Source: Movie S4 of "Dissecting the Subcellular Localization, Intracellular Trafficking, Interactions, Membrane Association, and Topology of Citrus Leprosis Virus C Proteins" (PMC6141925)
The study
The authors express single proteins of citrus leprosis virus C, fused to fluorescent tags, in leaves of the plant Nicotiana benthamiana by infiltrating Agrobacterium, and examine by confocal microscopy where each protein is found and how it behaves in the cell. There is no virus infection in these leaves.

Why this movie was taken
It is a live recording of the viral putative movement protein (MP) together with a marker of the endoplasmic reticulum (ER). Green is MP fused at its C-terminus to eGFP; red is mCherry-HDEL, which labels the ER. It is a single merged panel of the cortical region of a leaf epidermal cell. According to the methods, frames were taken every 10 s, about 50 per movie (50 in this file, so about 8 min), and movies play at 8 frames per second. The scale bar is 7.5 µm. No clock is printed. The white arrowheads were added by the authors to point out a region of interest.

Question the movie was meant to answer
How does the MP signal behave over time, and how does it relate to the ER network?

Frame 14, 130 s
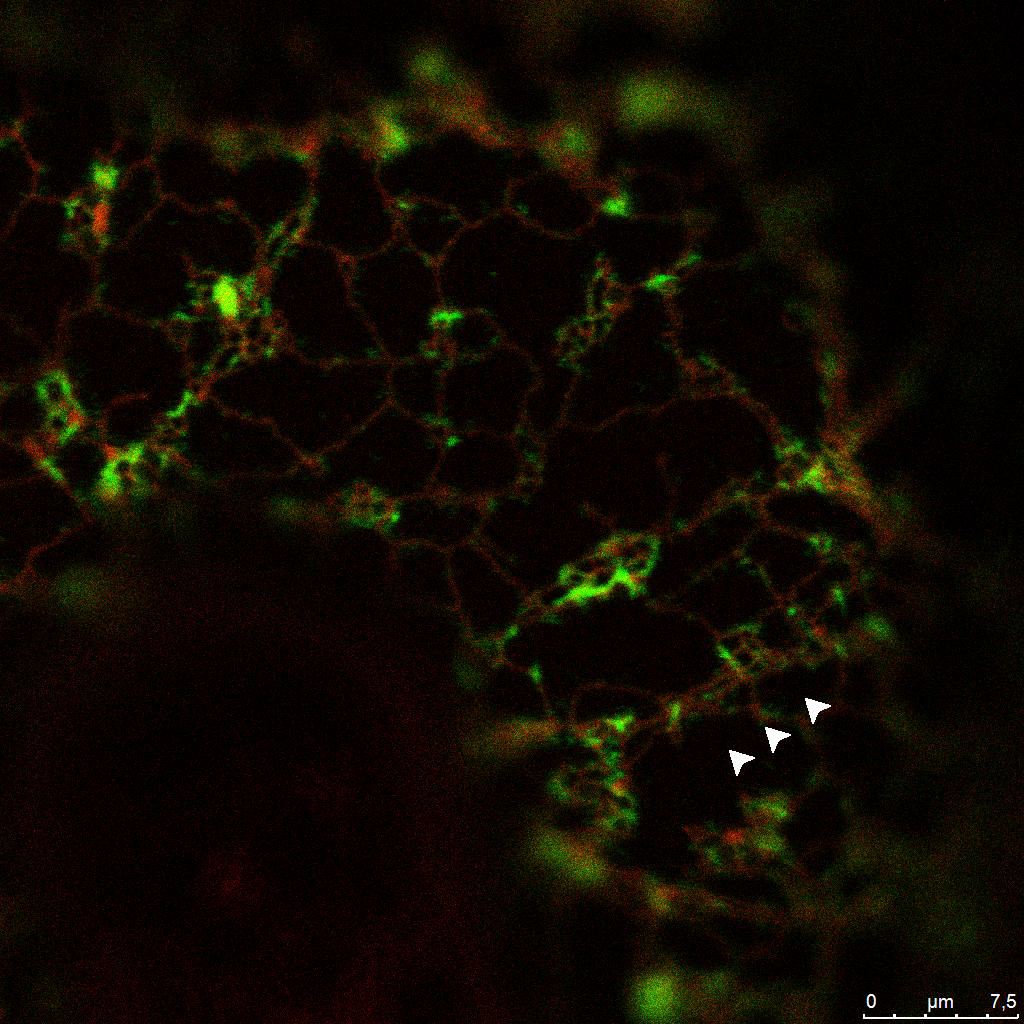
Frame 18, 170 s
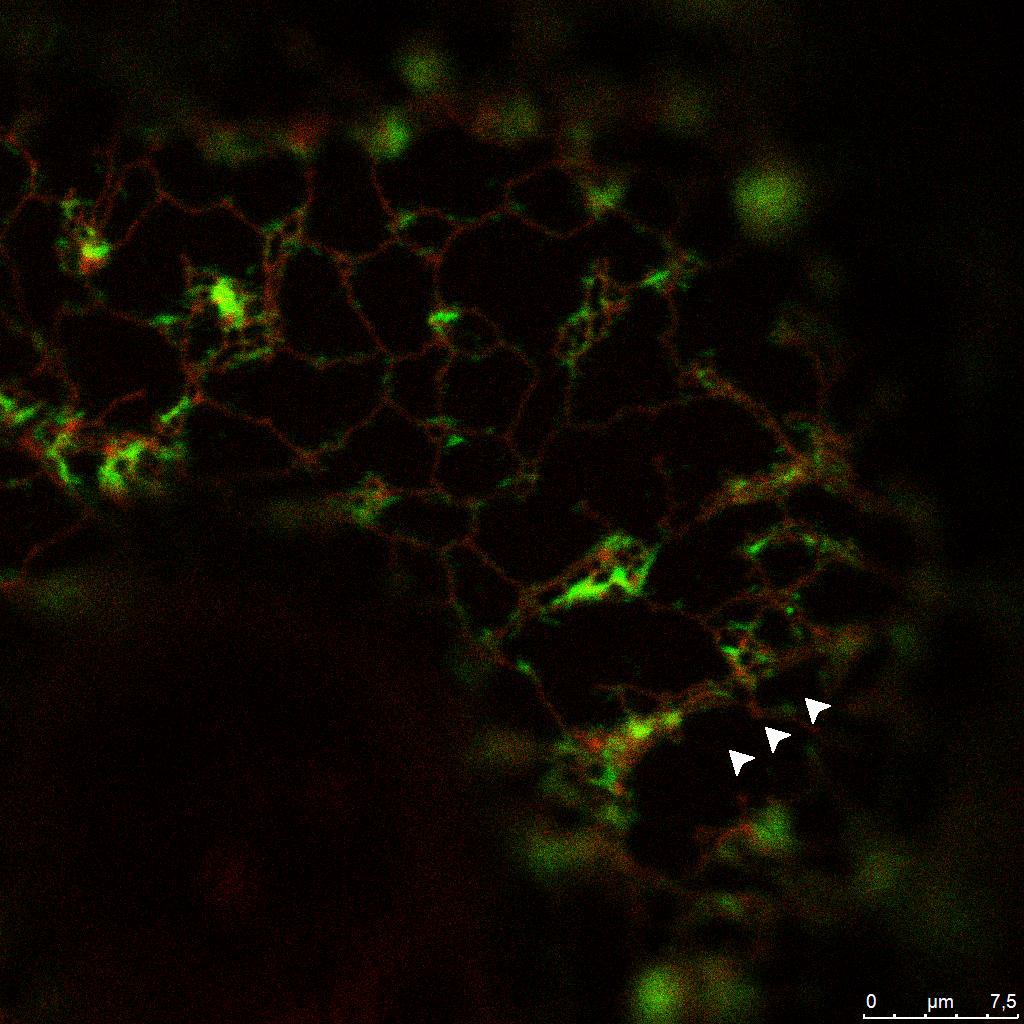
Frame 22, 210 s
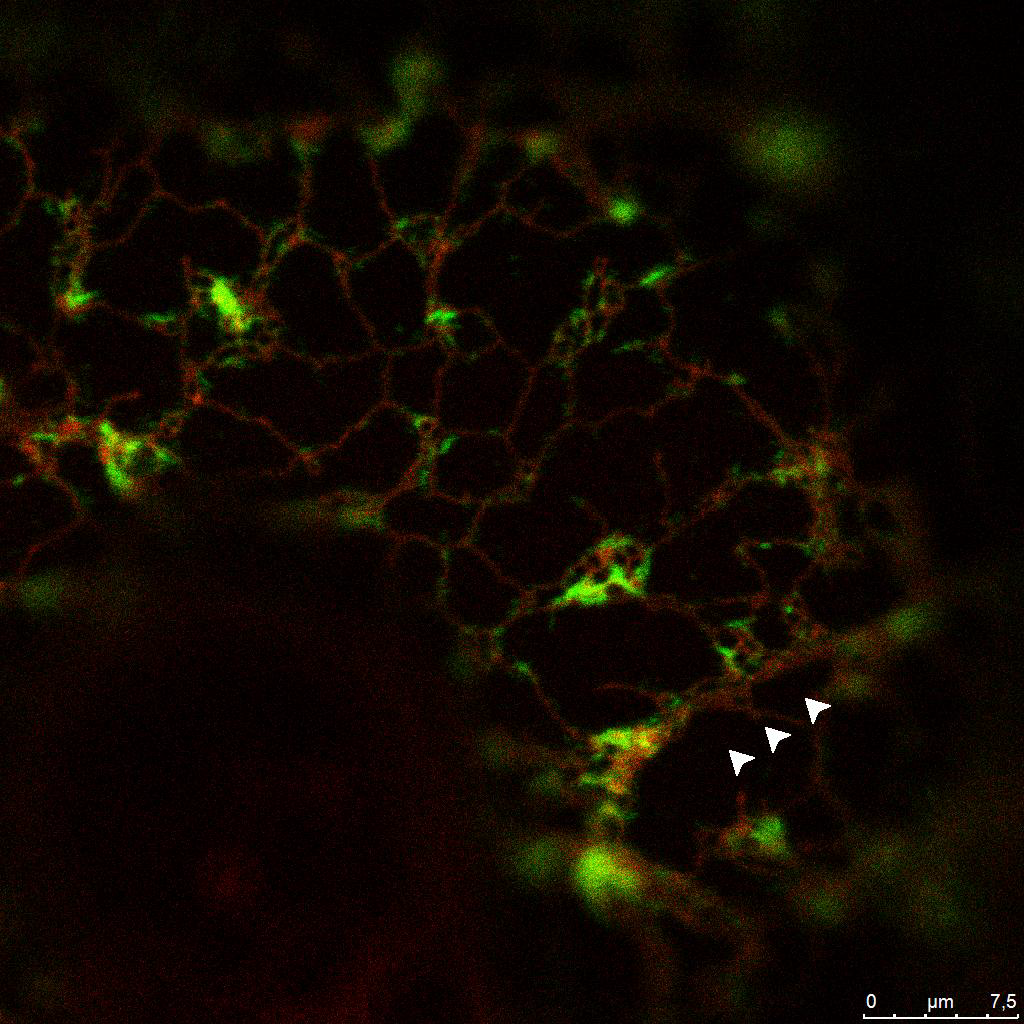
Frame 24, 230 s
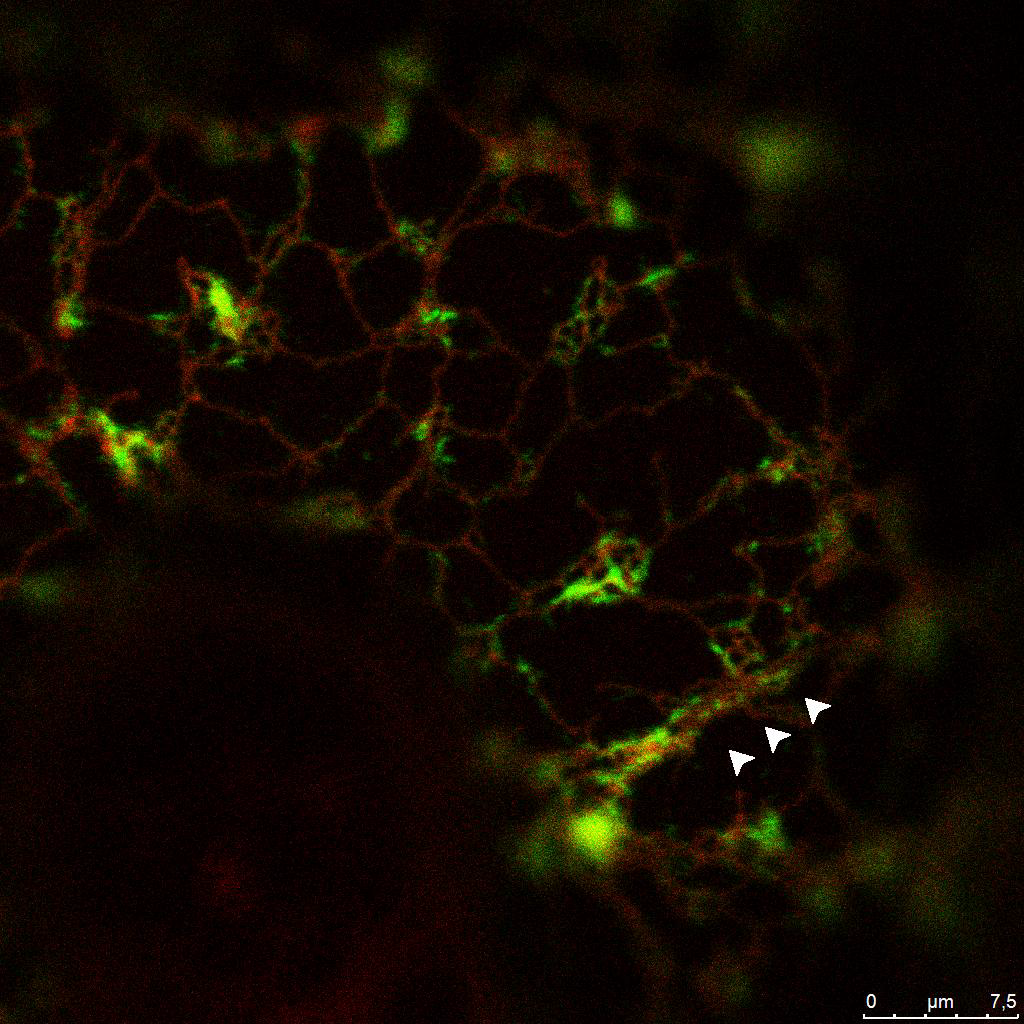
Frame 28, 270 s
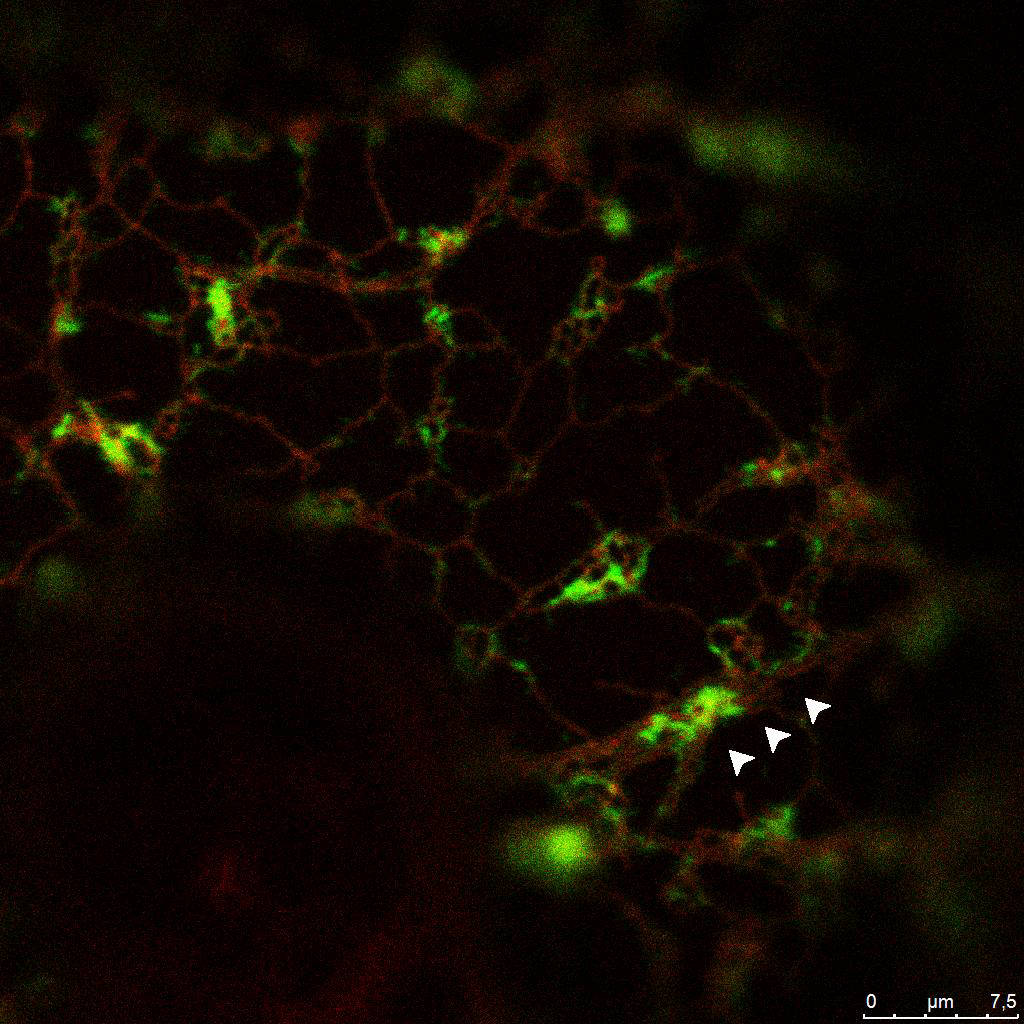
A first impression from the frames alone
A joined MP–HDEL pair travels together, its order reverses, and it docks as an MP band across a thick ER strand. Seen: an MP clump meets an HDEL-rich swelling at about 140–160 s. The pair then slides roughly 5 µm along the strand by about 230 s, slowing down, pauses, creeps again at 360–390 s, and holds from about 400 to 490 s just above the hub. Early on MP lies on the border side with HDEL ahead; by 350–390 s HDEL lies on the border side and MP on the hub side. At the end MP is a short band lying across the thick HDEL strand. The notes followed this pair only to its meeting. Inference: two ER domains can stay joined as one cargo while remaining unmixed, and MP may slip past or rotate around the lumenal swelling. A transverse band on a strand would fit a collar around bundled tubules or a fixed contact crossed by flowing ER.

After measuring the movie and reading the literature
Viral protein clump overtakes an ER swelling once
In one event in one cell, a clump of a plant-virus movement protein meets a swelling of the endoplasmic reticulum, slides with it for about 5 micrometres, passes from behind it to in front of it, and stops with the two labels on top of each other.

First, the limits. This is one reversing event, out of two MP-HDEL pairs followed by hand, in one cell. Cause is untested: there is no Golgi or membrane-ER marker, no z-stack, no simultaneous fast scan and no second MP-HDEL movie.

Citrus leprosis virus movement protein (MP), expressed alone, forms patches on the leaf cell's endoplasmic reticulum (ER). The first reader reported that an MP clump joined a swelling rich in lumenal HDEL marker, travelled with it, swapped order and docked as a band.

The travel and the swap are seen. MP starts 2.0 um behind a resting HDEL swelling and closes to 0.56 um by 160 s. Both slide 5.0 um in 70 s, slowing. MP passes along one flank; the separation crosses zero at 210-220 s and reaches -0.50 +/- 0.06 um at 280-350 s. Bleed-through subtraction keeps the crossing; saturation is negligible. Movie-wide lag between channels is near zero, and an imposed lag is recovered. At matched speed the test is thin: seven windows, plus one faster clump with 0.034 frame lag.

Other parts fail. The second advance is a hop. The labels finish coincident along the strand, 0.04 +/- 0.06 um. The swelling does not persist as one object: its peak halves, some HDEL stays at a junction, and HDEL brightens again under MP. The 'band' was transverse long before docking and usually lies off-centre, so a collar is unsupported.

Evidence also weakens its significance. The other pair kept MP in front. An automatic survey flagged order flips in 3 of 7 candidate pairs, or 6 of 14 with looser thresholds, where this pair itself no longer counted; two of the other flips were ordinary remodelling when viewed. Static MP patches show wandering label offsets of up to similar size.

The simplest inference is an MP-rich ER patch and a mobile lumenal expansion, loosely coupled on the same stream. A related cilevirus MP spans the membrane with both ends in the cytosol, so the labels need not coincide. MP beside a tethered Golgi body is a serious rival.

The nearest paper is the source itself: it reports MP moving on and decoupling from ER, but Figure 6c follows another clump, and Figures 3, 4, 5, 10, S2 and S3 do not show this event. What is left as new is one measured change of order. It is a modest instance of known ER-bound MP motion.

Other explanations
(a) One joined two-domain cargo that rolls, domains staying unmixed: about 12%. For: contact kept for 5 um, smooth sign change, steady lateral offset. Against: HDEL spreads, is partly left behind and ends under MP. (b) MP on or beside a Golgi body / ER exit site tethered to ER: about 17%. For: compact patch near 1.2 x 0.6 um; paper's Fig 4b MP-Golgi, PCC 0.34; Golgi and exit sites described as moving as a unit. Against: no Golgi marker; most MP patches here are irregular ER-bound shapes. (c) Crossing of objects at different depths: about 8%. No z data; shared track for 5 um speaks against. (d) Scan lag, channel shift, bleed-through or saturation as the whole cause: about 3%. Tests; also MP is behind at frame 18 and ahead at frame 38 when moving the same way fast. The speed-matched test is thin (7 windows, 1 clump). Collar around tubules: unsupported, patch is off-centre and transverse before docking.

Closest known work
Nearest: PMC6141925 (source, opened): same movie, MP go-and-stop motion along and decoupling from ER. Left as new: one measured MP-versus-HDEL separation with a change of order. Others opened in passages: PMC7859179, cilevirus p32 MP transport, cites ER trafficking, no such pair in the passages; PMC7922530, CiLV-C2 MP is integral with both ends cytosolic and CiLV-C MP is argued to be alike, which allows MP and a lumenal marker to differ; PMC4749231, TSWV NSm puncta on HDEL-labelled ER; PMC3516811, RSV NSvc4 said to move on actin and ER; PMC5853478, Golgi and ER exit sites move as a unit, ER follows trapped Golgi bodies; PMC3259505, PSLV TGBp3 rearranges ER and Golgi. Abstract only: PMC7094074, ER remodelling around fixed nodes.

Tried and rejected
Failed scripts redone: checks (static-patch test in a check also used wrong coordinates). Scan lag was considered first because early separation shrinks as the pair slows; rejected as the whole cause. The automatic pair survey does not isolate this event: 3 of 7 or 6 of 14 candidates flip, depending on threshold; two flips viewed were remodelling. No chance-level null was run for it. Static MP patches also show label offsets wandering by up to about 0.5-0.7 um over time, with one patch changing sign, so offsets of this size occur without travel. Arrowhead clump: labels move largely together by eye only. Collar rejected.

